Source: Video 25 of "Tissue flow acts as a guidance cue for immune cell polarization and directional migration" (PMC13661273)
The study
The authors culture explants of the anterior ventral blood island, containing ectoderm and mesoderm, from stage-18 embryos on fibronectin-coated dishes. They film single EM cells, the first embryonic immune cells, among ectodermal cells and test what affects their movement.

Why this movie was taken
It is an explant optogenetic experiment on low fibronectin. EM cells express Ruby-LifeAct, which labels filamentous actin. Ectoderm mosaically carries Opto-ILID-p63DH: 454-nm light recruits an mCherry-tagged Rho activator to the membrane, intended to make those cells contract. A region of ectoderm behind a moving EM cell is activated; its position is not marked in the first and last frames. Ruby and mCherry share the red channel, apparently shown here as inverted grey (darker means more signal). Single panel; the clock runs from 0 to 598 s, scale bar 20 µm. The general protocol starts activation at frame 16 and repeats it every five frames; whether this file follows that exactly is unsure.

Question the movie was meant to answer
What happens to the shape and filamentous actin of an EM cell when nearby ectoderm is light-activated?

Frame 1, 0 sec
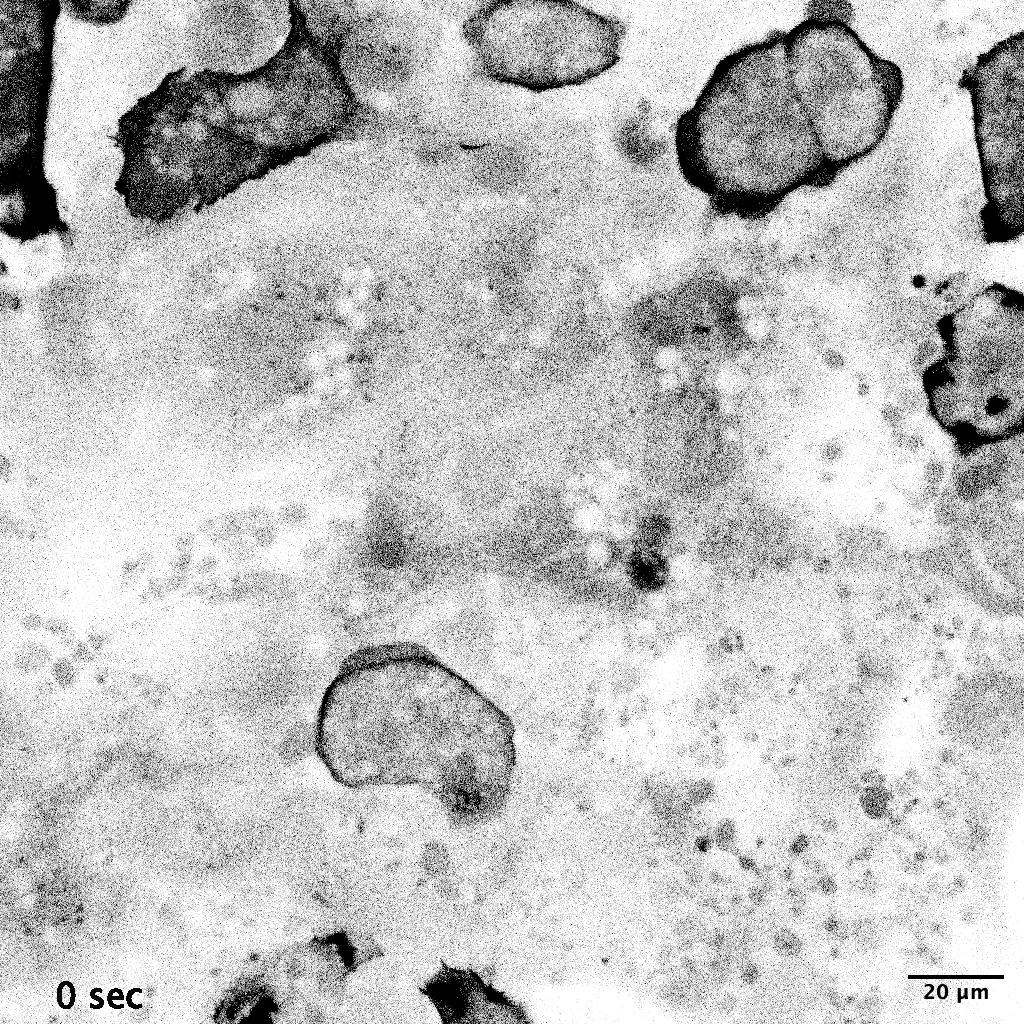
Embryonic myeloid (EM) cells, the embryo's first immune cells, are crawling here among ectodermal cells on sparse fibronectin. Low fibronectin offers few adhesion sites, so an EM cell probably relies more on cortical contractility, blebs and pushing against its surroundings than on strong substrate grip. The ectoderm may therefore be a mechanical partner rather than mere scenery. The experiment tests this: light recruits a Rho activator to the membrane of Opto-ILID-p63DH ectoderm, which should raise actomyosin tension there, while Ruby-LifeAct reports F-actin in the EM cell.

If the general protocol holds, activation has not begun, so this is the baseline. The isolated cell amid the faint ectoderm, about 40 µm long, is the likeliest EM cell to follow. Its F-actin forms a thin, nearly continuous cortex around a paler interior. At one end a weakly labelled cap bulges beyond a sharp actin line, as expected if membrane has blebbed off its old cortex; the opposite side is indented beside a small actin-denser lobe. The cell is thus already polarised in shape, but one frame cannot tell front from rear. Other cells, several paired or clustered, have thicker, patchy rims; because Ruby and mCherry share the channel, their identity and F-actin content remain uncertain.

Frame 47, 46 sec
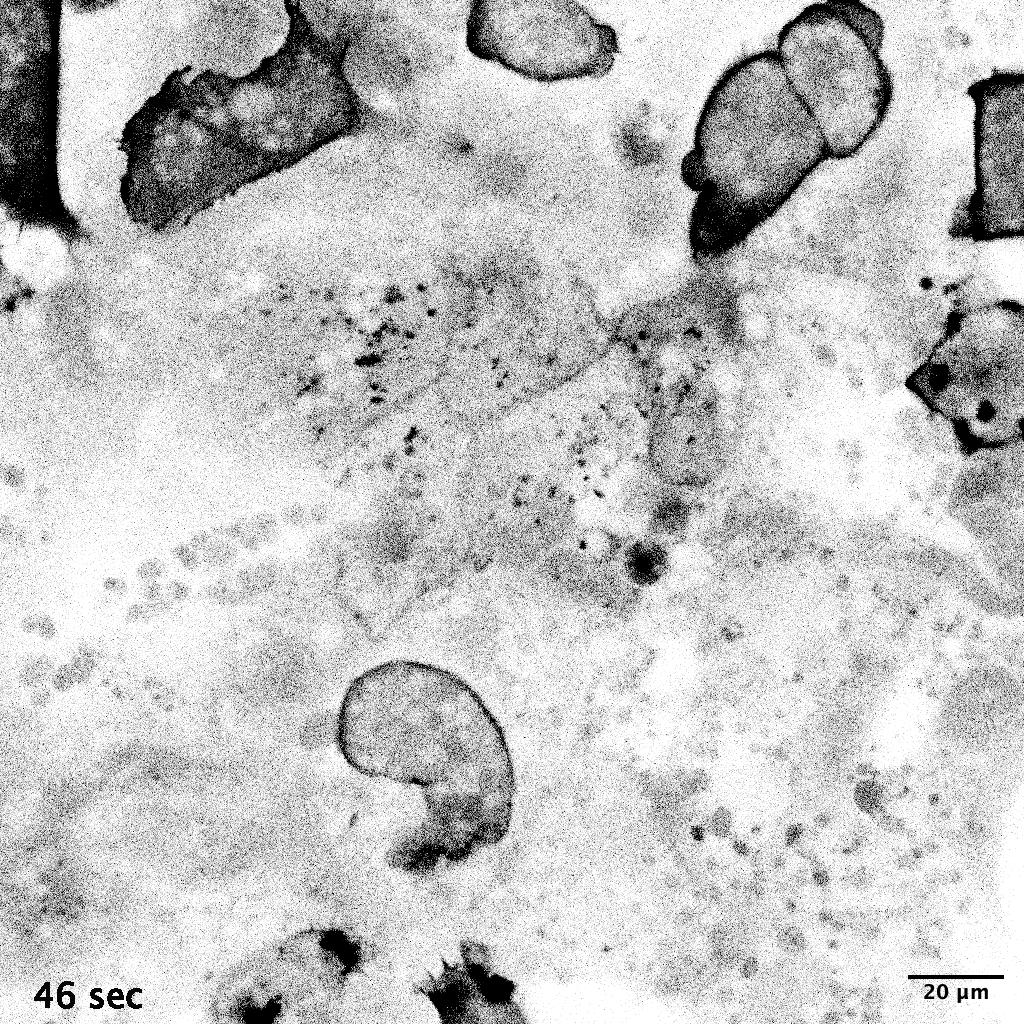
The light switch engages in the ectoderm behind the followed EM cell. A target circle appears there at 15 s and returns every 5 s. Ectodermal puncta, sparse and steady until then, brighten at once and diffuse signal resolves into cell borders, as expected if the mCherry-tagged Rho activator leaves the cytosol for membranes. The response spreads beyond the circle. The tissue also starts pulling together: landmarks around the target, nearly still before 15 s, converge by roughly 10% of their area per minute at about 19–37 s. That fits rising actomyosin tension, although tension is not measured and single borders have not clearly shortened.

The EM cell reveals its front: the actin-rich lobe, facing away from the activated ectoderm, extends roughly 15 µm and ends in a ragged F-actin edge. The opposite cap disappears into a smooth cortex, probably a retracting bleb, while that rear advances a few micrometres. Because the lobe was already growing at about 0.25 µm/s before 15 s, light did not start it. A paired cell also sends an actin-dense protrusion, but toward the activated ectoderm.

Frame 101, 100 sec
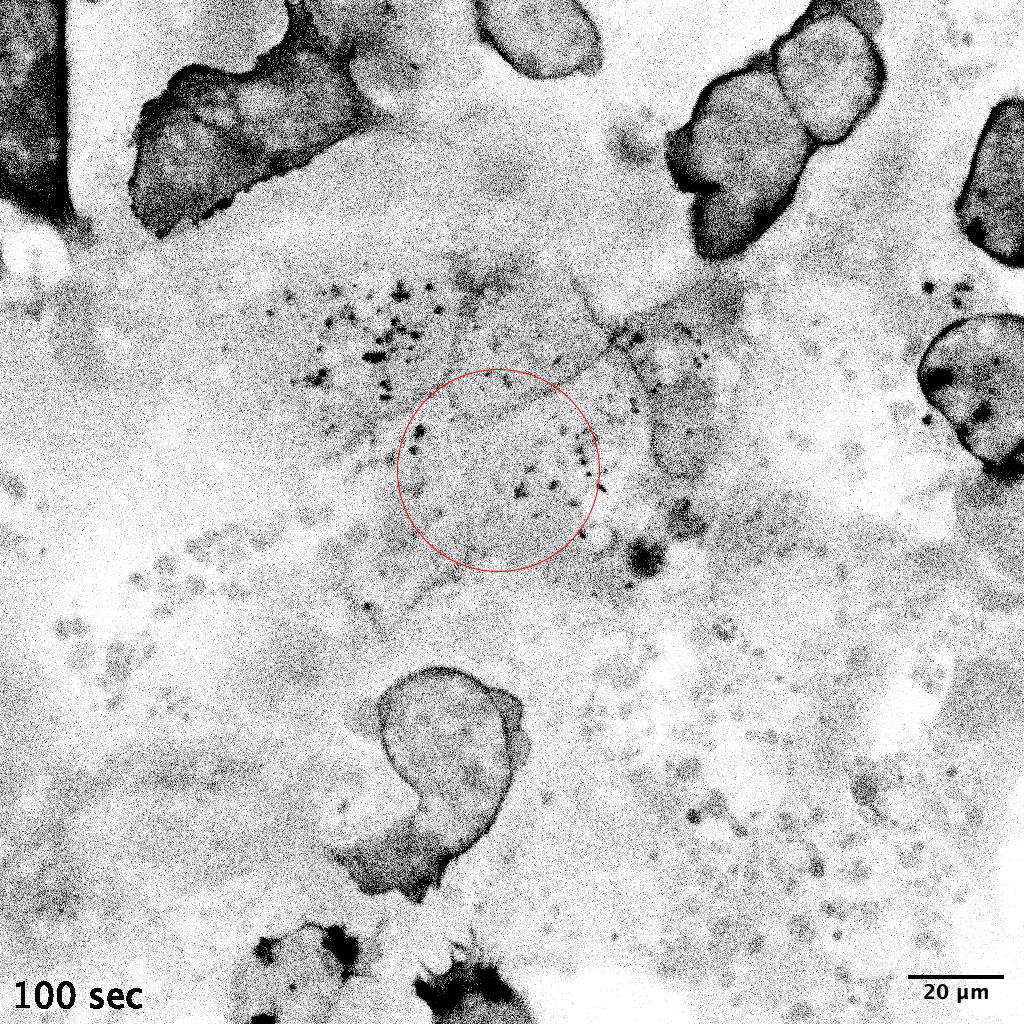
The EM cell finishes extending its front and then stalls while the light pulses continue. Its F-actin-rich lobe keeps growing away from the activated ectoderm, gaining roughly 10 µm by about 74 s, then holds as a broad ragged sheet; its tip slips back slightly by 100 s. The flank on the concave side draws in about 8 µm while the outer flank stays put, so the body narrows. A granule resting against the moving flank travels with it, so surrounding tissue may be pressing there. The neck behind the lobe widens, and cytoplasm is probably squeezed forward. From about 94 s small, weakly labelled bulges sit outside a sharp actin cortex at the rear and along the outer flank. They look like blebs, suggesting high pressure or weak membrane–cortex attachment.

The target circle returns every 5 s through 100 s. Ectodermal borders sharpen, and landmarks around the target keep converging by about 4–7% of their area per minute, consistent with sustained contraction. The paired cell's protrusion toward the activated region stalls and loses its dense F-actin filling, while that cell blebs at its flank. Blebbing is therefore not unique to the followed cell, and a direct light effect on it remains unproven.

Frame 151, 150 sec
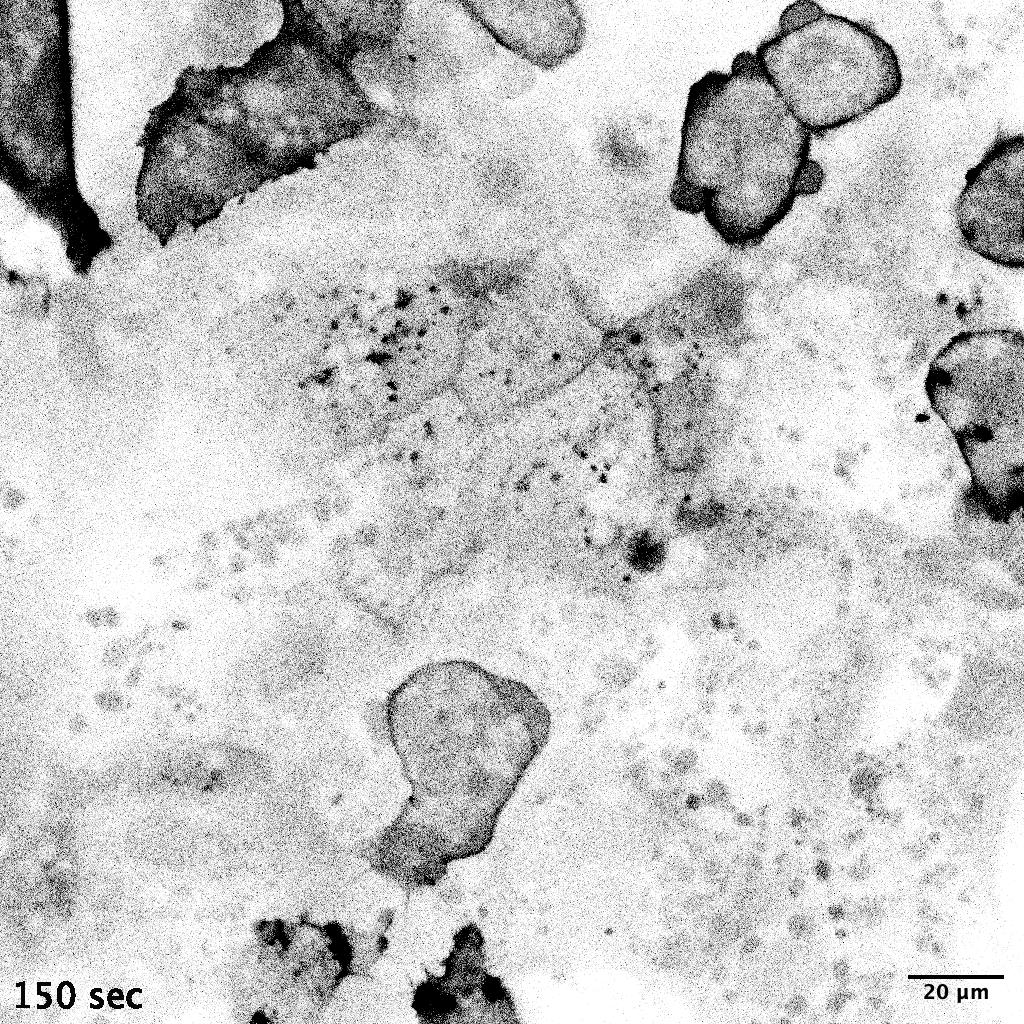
The EM cell's advance fails here: it pulls its front back and sends volume toward the rear. The ragged actin-rich sheet loses a few micrometres of its outer edge by 106–110 s, then shrinks into a blunt lobe whose tip has withdrawn about 6 µm by 150 s. The back does not follow forward, and the body widens by roughly 5 µm on its outer flank.

The outer-flank blebs merge into a smooth contour by 108–117 s, probably as cortex rebuilds beneath their membrane. A broader, weakly labelled bulge then forms there by 142–150 s. Poor front adhesion on low fibronectin would let internal pressure find this weaker cortex instead, though adhesion is not seen.

No target circle appears after 100 s, so the marked light series has probably ended. The ectoderm does not relax at once: recruited puncta and borders remain near their peak and landmarks keep converging by about 6% of their area per minute. The front therefore withdraws while tissue is still drawing together behind the cell. The paired cell rounds up and blebs on several sides, while a cell farther off extends an actin-dense protrusion, so EM-like cells share no common direction.

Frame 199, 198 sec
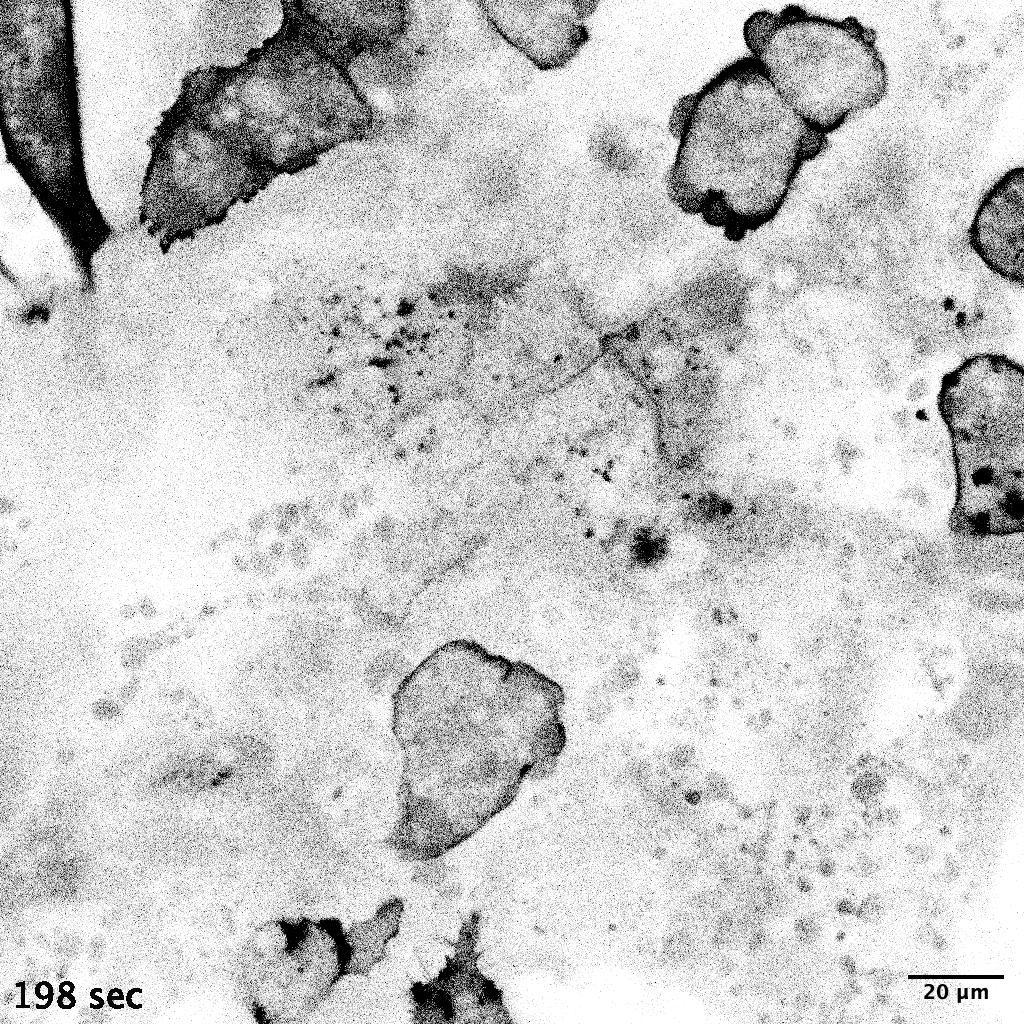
The EM cell goes on dismantling its front and drifts several micrometres back toward the activated ectoderm, so its failed advance is becoming a loss of polarity. The actin-rich lobe keeps a ragged edge until about 166 s, then shrinks. By 198 s only a small labelled corner remains, the neck is gone and the body is a broad wedge.

The outer flank and rear become the active surface. The bulge seen at 150 s gains a sharp F-actin rim by 158 s, as expected if cortex reassembles under a bleb. New bulges follow, leaving by 198 s a notched rear contour with actin-dense patches. Without a holding front, cortical contraction probably just shuffles cytoplasm from one weak spot to another, deforming the cell without forward movement.

The paired cells bleb in similar cycles, some bulges changing within about 8 s. Ectodermal puncta have fallen by about a quarter from their peak and the borders start to fade, as expected once light stops holding the Rho activator at membranes. Ectodermal landmarks still converge by about 6% of their area per minute, so the shape changes coincide with contraction-like flow, but its force on the cell is not measured.

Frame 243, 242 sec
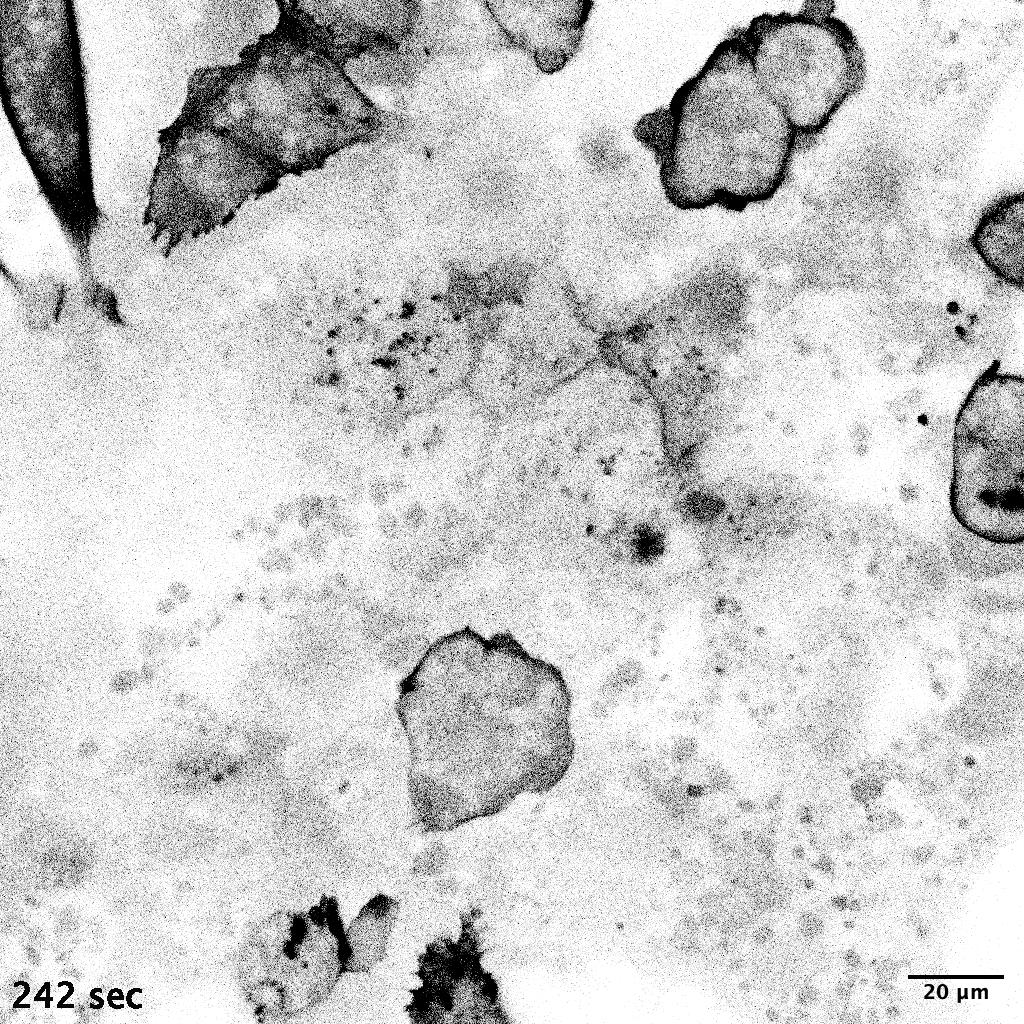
The EM cell is still losing its front–rear axis, rounding up rather than choosing a new direction. The remaining front corner draws in by about 6 µm, mostly after 213 s, while the side facing the activated ectoderm moves out by about 3 µm, turning the wedge into a blunt polygon. Unequal displacement at the two ends means this is mainly shape change, with little net migration.

A new attempt at protrusion also fails: the outer flank swells into a corner by 220–227 s, then flattens by 235 s. Small F-actin-dense notches and tips collect along the side nearest the activated ectoderm, where they may mark cortex rebuilt over small blebs. They are not yet a stable new front.

The paired cells behave similarly, withdrawing several micrometres from the activated region as their blebs shift to the flank. Ectodermal landmarks keep converging by about 6–8% of their area per minute, although puncta are down by about a third and several borders are now too faint to follow. Compression by this tissue or weak anchorage on low fibronectin could each explain the stall.

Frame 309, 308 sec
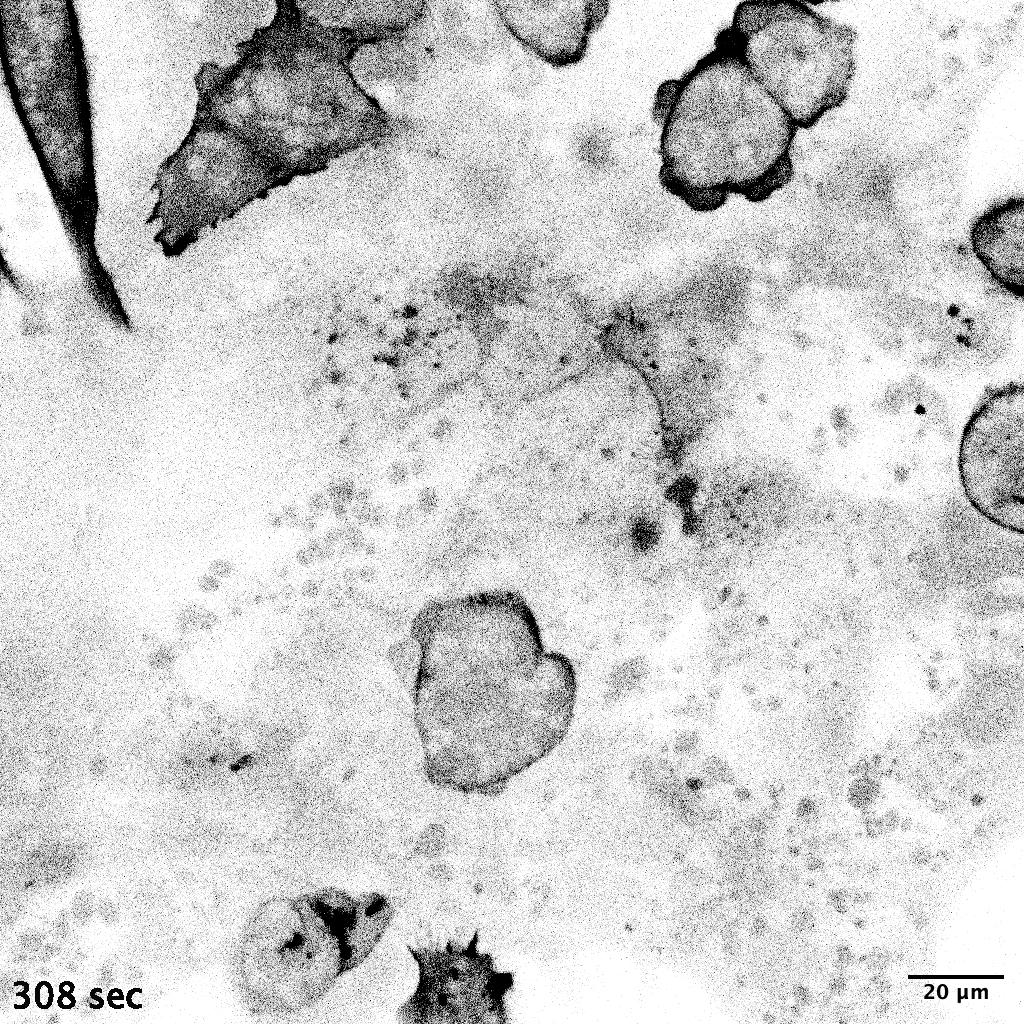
The EM cell recovers a direction and reverses: it moves toward the activated ectoderm. The side facing that region advances and the old front withdraws, each by about 7 µm, so this is net displacement rather than only rounding. A smooth, weakly labelled lobe emerges around 275 s. By 297–308 s its rim is rich in F-actin, while a deep notch separates it from the outer flank. Late F-actin accumulation suggests a broad bleb rebuilding its cortex; the notch may mark local contraction. Pressure-driven swelling could thus create a new front without the ragged sheet seen earlier.

Ectodermal flow contributes but does not account for the move: tissue around the cell shifts about 2 µm in the same direction while the cell's centre shifts nearly 6 µm. Convergence around the target slows from about 8% to roughly 3–4% of area per minute as the recruited signal fades to about half its peak, so the contraction is probably winding down. The paired cells keep blebbing without migrating, and a neighbour loses its pointed, actin-rich tip and rounds up, so there is no shared directional response.

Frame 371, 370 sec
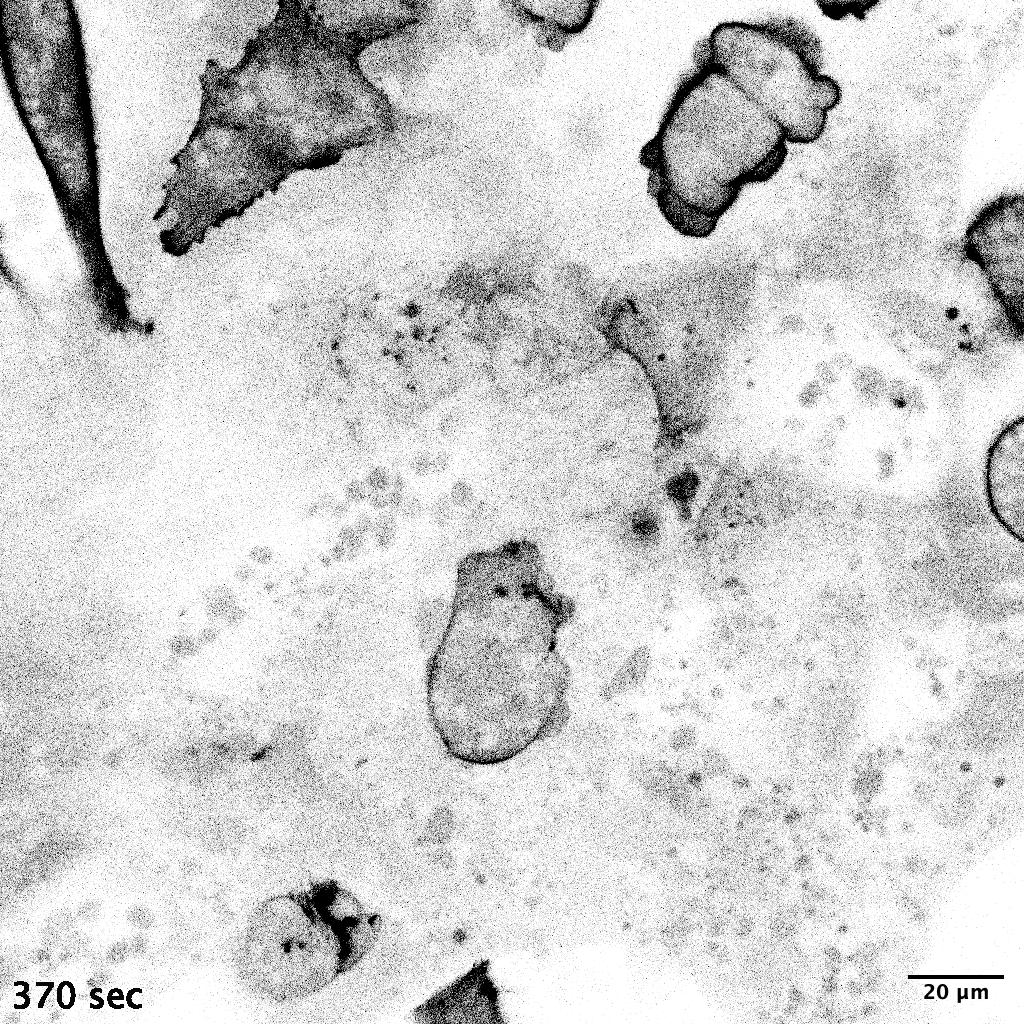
The EM cell commits to its reversal, now travelling toward the activated ectoderm by what looks like bleb-driven movement. This strengthens my reading that pressure made the new front. Its F-actin rim fragments between 318 and 329 s; from about 339 s a weakly labelled cap pushes past it, fastest from 339 to 360 s. The old cortex stays behind as a broken line, then dense spots across the neck, while F-actin patches appear at the cap's blunted tip by 370 s, probably as new cortex halts expansion.

The front gains about 11 µm and the rear follows by about 6 µm, narrowing the cell. A brief rear bulge around 349–360 s retracts before the rear's last few micrometres of advance, consistent with cortical contraction sending volume forward.

The movement is mostly the cell's own: its centre shifts about 7 µm toward the target while the surrounding tissue shifts only 1–2 µm that way and somewhat more sideways. Convergence of the ectoderm also dies away by about 350 s, so the fastest cap growth comes as tissue flow stops. Most labelled borders are now too faint to judge shortening. The paired cells keep blebbing and drift about 5 µm toward the activated region.

